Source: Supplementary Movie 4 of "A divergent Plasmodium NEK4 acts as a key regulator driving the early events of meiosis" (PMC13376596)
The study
The authors work with the rodent malaria parasite Plasmodium berghei. In this parasite meiosis takes place in the zygote, just after fertilisation, while the zygote develops towards a motile ookinete over about 24 h. They use live imaging, expansion and electron microscopy, a nek4 knockout and omics to study what NEK4 does in this period.

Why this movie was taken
It follows nuclei and microtubule-related structures together in living early zygotes. The parasites express EB1 fused to GFP (green) and are not nek4 knockouts; in Plasmodium, EB1 marks the microtubule lattice and the microtubule-organising centre (MTOC). Hoechst (blue) stains DNA. A single panel shows a cluster of many cells by live fluorescence microscopy. Filming starts 2 h after gametocyte activation; the printed clock (min:s) counts from the start of filming and runs from 00:00 to 09:00 over 55 frames, about 10 s apart (interval worked out from the clock). Scale bar 5 µm. Playback is 50 times real speed.

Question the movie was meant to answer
How do the nucleus and the EB1-GFP signal behave over several minutes in early zygotes, and how do they relate to each other in position?

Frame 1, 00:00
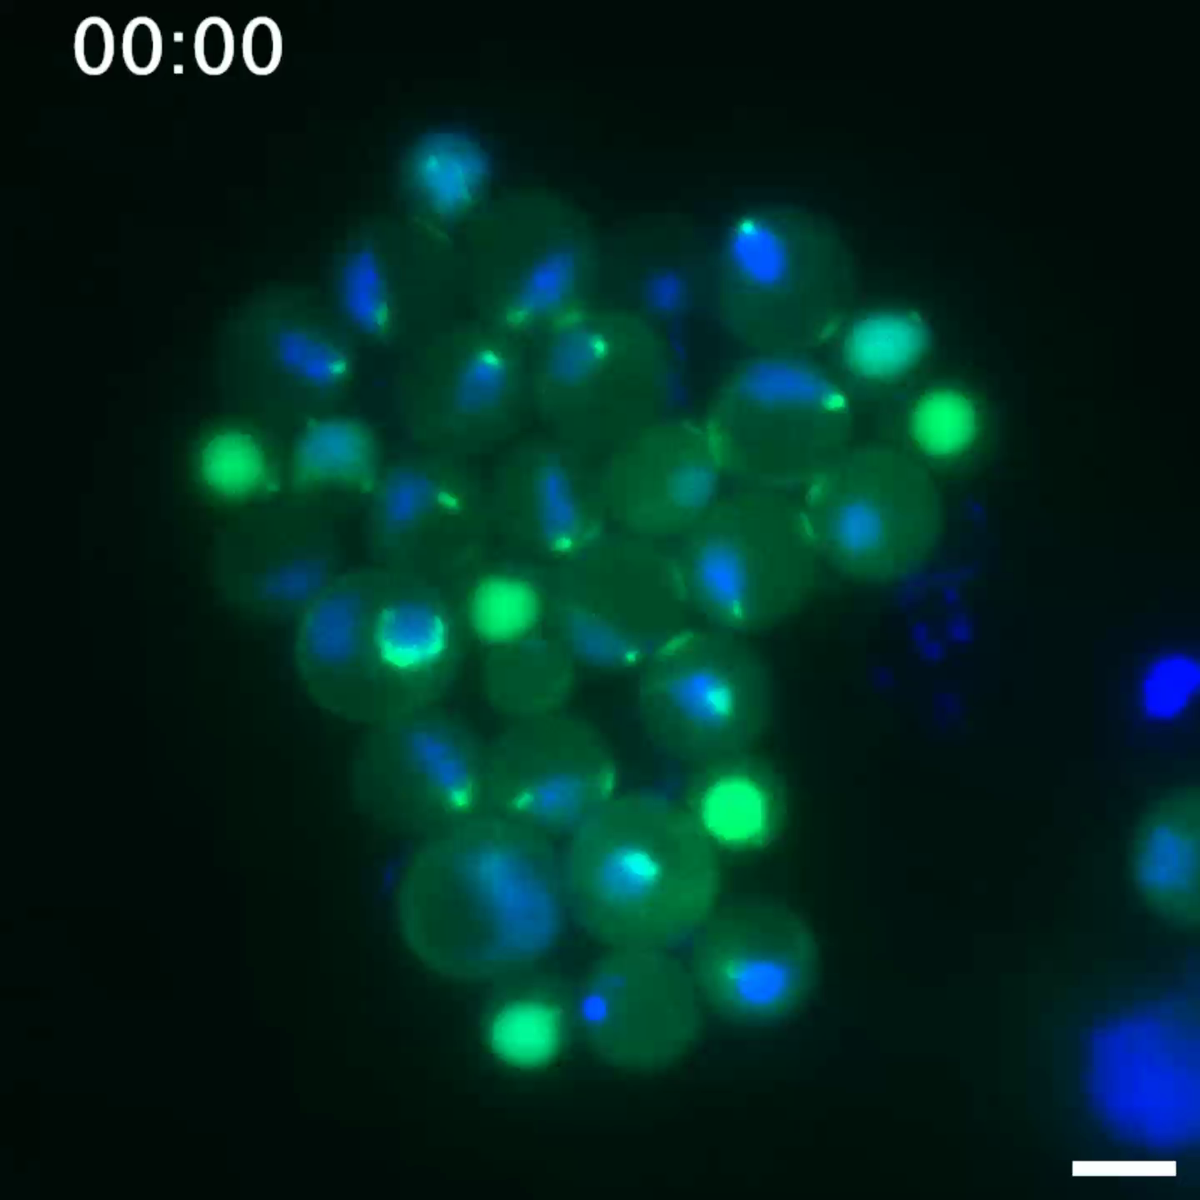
These round cells, about 6–8 µm across, are mostly early *Plasmodium berghei* zygotes, probably mixed with unfertilised female gametes and other gametocyte-derived cells. After a male gamete fertilises a female, the zygote replicates its DNA, enters meiosis and builds the polarity of the future ookinete. The nuclear envelope stays intact in *Plasmodium*, so an MTOC associated with the envelope could link the chromosomes inside to microtubules in the cytoplasm. EB1-GFP reports the MTOC and microtubule lattice, and Hoechst the DNA. The movie tests whether nucleus and MTOC move, and whether they do so together.

Many zygotes already look polarised: the nucleus is elongated or tapered rather than round, and a compact EB1 focus sits at or just beyond one tip, often near the cell edge. This suggests, but one frame cannot prove, that the MTOC pulls on the nucleus. Short EB1-positive arcs at some cell margins could be early cortical microtubules. Axonemes of attached male gametes are less likely, because in male gametocytes EB1 marks the spindle and almost disappears by exflagellation (PMC10199041). The cells are not synchronous: a few have rounder nuclei with no clear focus, and one holds two DNA masses, one of them rimmed by EB1, perhaps a male-derived cell or body taken up or overlapping. Several small, uniformly bright bodies show no DNA of their own; they may be residual male bodies or damaged cells, and say little about meiosis.

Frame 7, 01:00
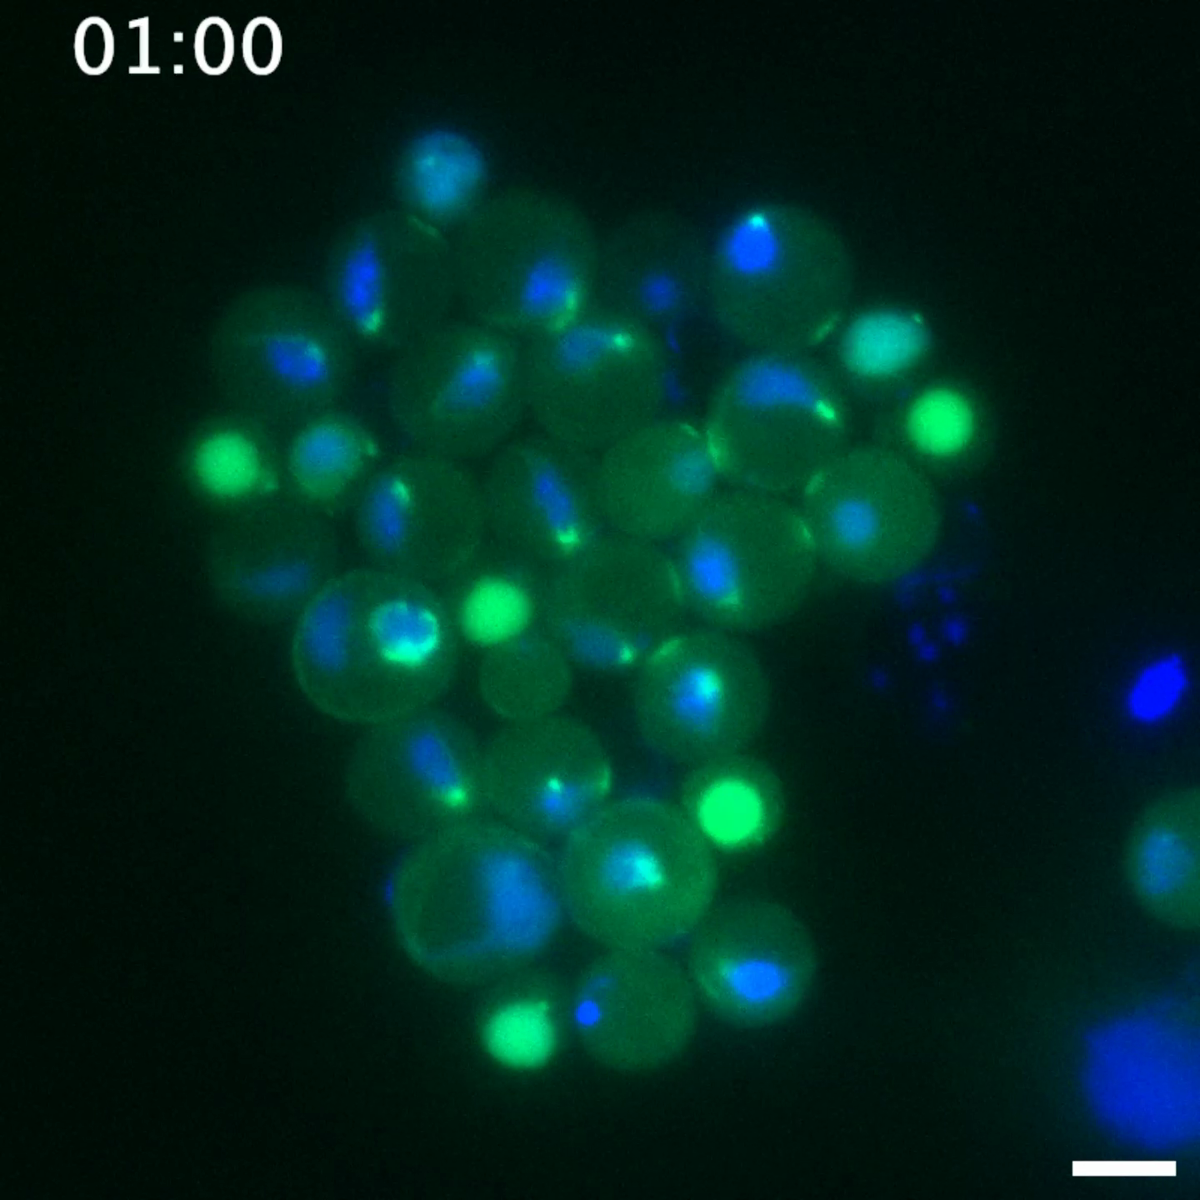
The zygotes are actively repositioning their nuclei, and the MTOC and nucleus move as a coupled pair, although this minute does not show which leads. In the left-central zygote, the EB1 focus begins about 2 µm from the nuclear centre and comes in by more than 1 µm within 30 s while the nucleus hardly shifts. It then swings round to the upper end by 01:00, and the nucleus turns by about 40° and lengthens slightly along the new axis. In an upper zygote the EB1 signal shifts across the nuclear tip as the nucleus shortens, and its neighbour's nucleus stretches toward an advancing focus. Displacements of 1–2.5 µm within a minute, in different directions in different cells, rule out drift of the cluster.

Repeated stretching and relaxing suggests variable force on a deformable envelope, probably from cytoplasmic microtubules and perhaps dynein, which drives the meiotic "horsetail" movement of fission yeast (PMC4359684). Pushing remains possible, since a focus that approaches a nearly still nucleus is not towing it, and dimming foci may simply have left the focal plane. The marginal EB1 arcs mostly stay put, so they look more stable than the nuclear foci. The EB1-rimmed DNA mass keeps its rim.

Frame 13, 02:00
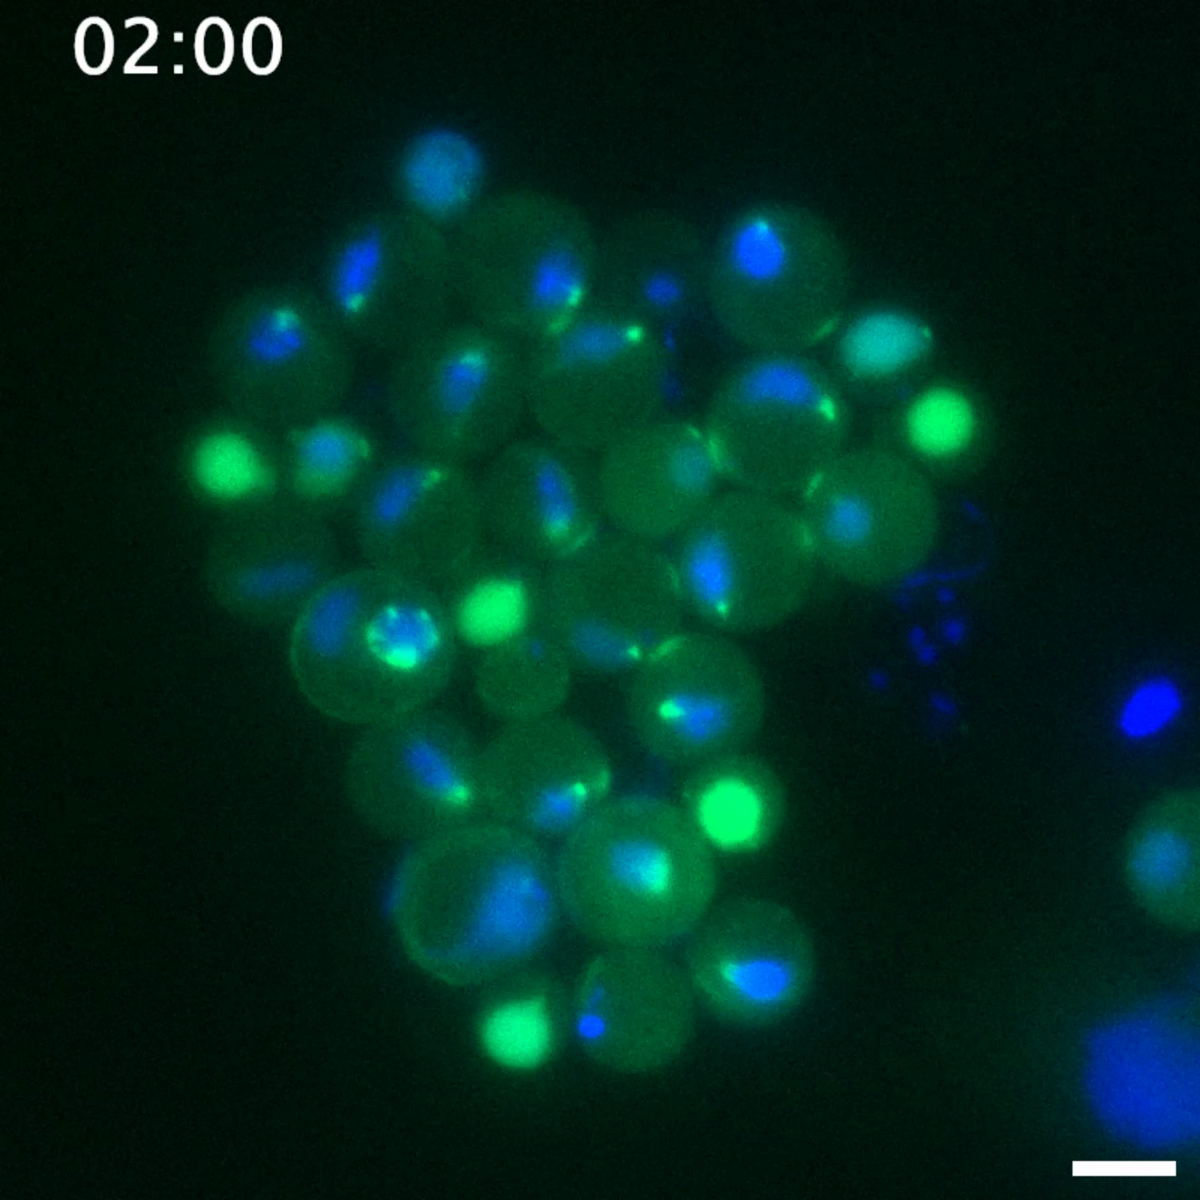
The zygotes keep changing the direction in which their nuclei are drawn out, so the force on the MTOC is not locked to one axis. The clearest case is a zygote right of centre in the lower half of the cluster. Its EB1 focus sits over the top of a compact nucleus, sharpens by 01:30, and between about 01:10 and 01:50 sweeps a quarter-turn to the left side, roughly 2 µm in all. The nucleus swings with it and ends as a wedge pointing at the focus, as expected if the MTOC tows the envelope. In this cell, though, 10 s sampling resolves no lag between them.

The left-central zygote's focus moves further outward and its nucleus tilts after it, while the far-left zygote's focus swings upward late in the minute. In the central zygote the compact focus becomes diffuse as the nucleus shortens, beside an EB1 arc that was already there; its microtubules may be splaying, or the focus may have left the focal plane. In the large lower-left cell a small EB1 focus comes into view at the upper end of the broad DNA mass from about 01:20, so this cell too has an MTOC-like structure. The marginal arcs hardly move, so nuclear motion does not require them to shift.

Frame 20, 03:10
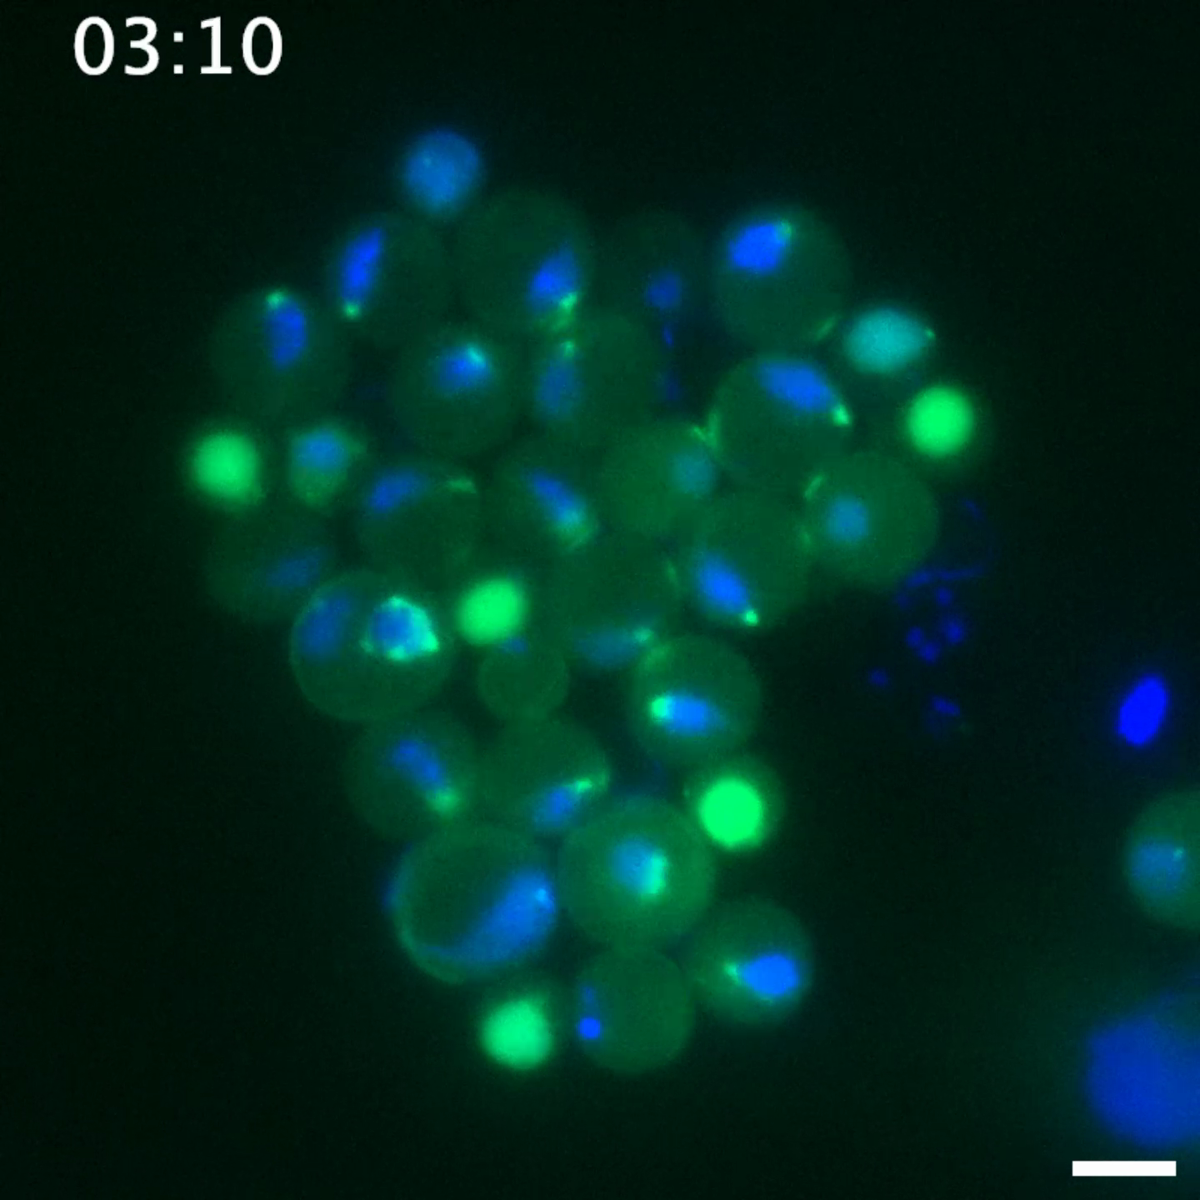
The MTOC can carry its nucleus through a large swing within one zygote. In the upper-central zygote, the EB1 focus sits almost still at the right tip of a transverse nucleus until about 02:20, then travels roughly 3 µm leftward along the upper side of the cell, mostly after 02:40. The nucleus turns nearly a quarter-turn with it and keeps one end facing the focus. The nuclear body moves away from the upper margin rather than trailing behind the focus, so simple towing is too narrow a picture; pivoting or microtubule pushing may contribute.

The far-left zygote's focus shifts to one side and back at the cell edge while its nucleus stretches toward it, as a reversing force would produce. The right-central nucleus also tilts with its focus. In the large lower-left cell, the EB1 focus has moved to the right side by 02:30 and the broad DNA mass has turned with it by about 50°, so its larger nucleus is coupled in the same way. The left-central zygote is the exception: EB1 becomes a streak at the margin, clearly separated from its nucleus, so the link is either long or out of focus. The EB1-rimmed DNA mass turns angular between about 02:40 and 03:20. The other marginal arcs hold their places.

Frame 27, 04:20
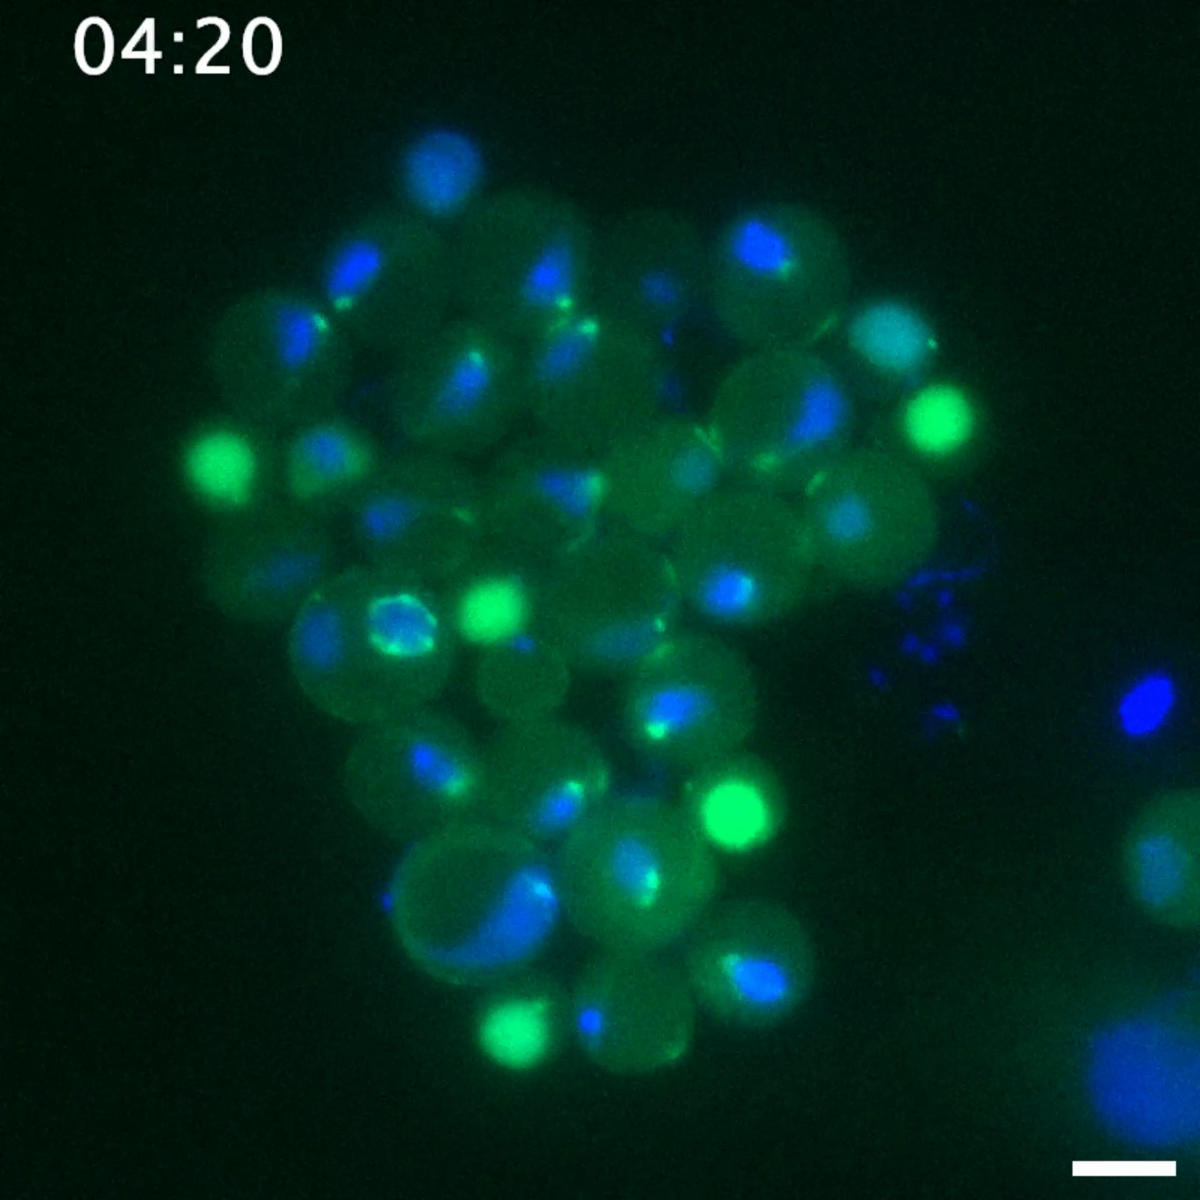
The MTOCs keep reorienting their nuclei, and one zygote gives the best evidence so far for towing. In the upper-right zygote, the EB1 focus travels about 4 µm along the cell edge, from the right side to the bottom, moving fastest in the last 10 s, when it covers about 1.8 µm. Its nucleus leaves the top, swings down the right flank and turns by roughly a quarter-turn, but it falls behind: the focus has gone about 125° round the cell and the nuclear centre only about 40°. This is what a cortex-following MTOC dragging a tethered nucleus would produce.

The lower right-of-centre zygote, whose focus earlier swept from top to left, now carries it on toward the bottom, mainly after 03:40, and the nucleus turns too. The upper-central zygote instead partly reverses, so both continued turning and back-and-forth motion occur. In its left neighbour, the nucleus lengthens while the focus barely moves, suggesting stretching against an anchored end. The right-central nucleus rounds up beneath its focus, through relaxation or tilting out of plane.

The central zygote's focus shifts upward, away from the EB1 streak below. That streak lay beside the focus from the start and has not moved, so it belongs with the stable marginal arcs rather than being microtubules left behind.

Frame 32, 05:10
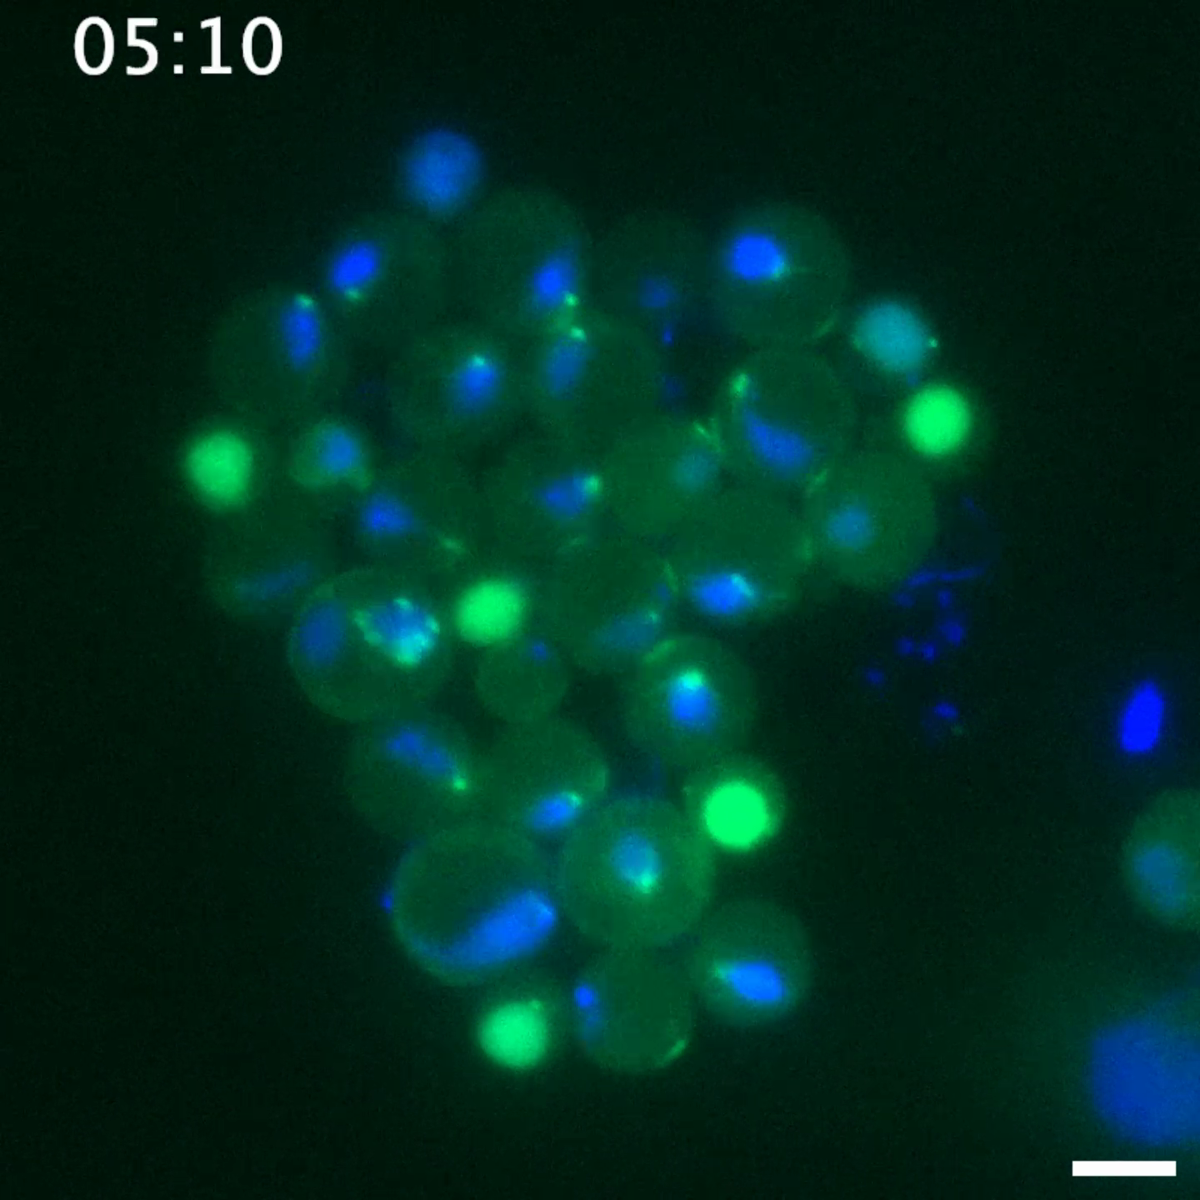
The zygotes keep swinging their nuclei around the cell, and the upper-right one now gives the strongest case for towing. Its EB1 focus continues in the same direction along the margin, from the bottom round to the upper left, nearly 5 µm in 50 s. The nucleus follows from the right flank to the bottom, which its centre reaches about 40 s after the focus passed, and it tapers toward the focus throughout. During this circuit, then, the MTOC goes first. Sustained travel along the edge fits an MTOC pulled by force at the cortex, perhaps by dynein, though EB1 alone cannot identify the motor.

The lower right-of-centre zygote shows a different route: between 04:30 and 05:00 its focus appears to cross the face of the nucleus, from lower left to top. In a single plane this could be movement along the cortex above or below the nucleus as well as across the cell interior. The right-central nucleus re-elongates as its focus returns to one tip, while the upper-central zygote's left neighbour shortens, so the stretching is reversible.

The EB1-rimmed DNA mass becomes irregular again and its rim patchy, so it is deformed repeatedly.

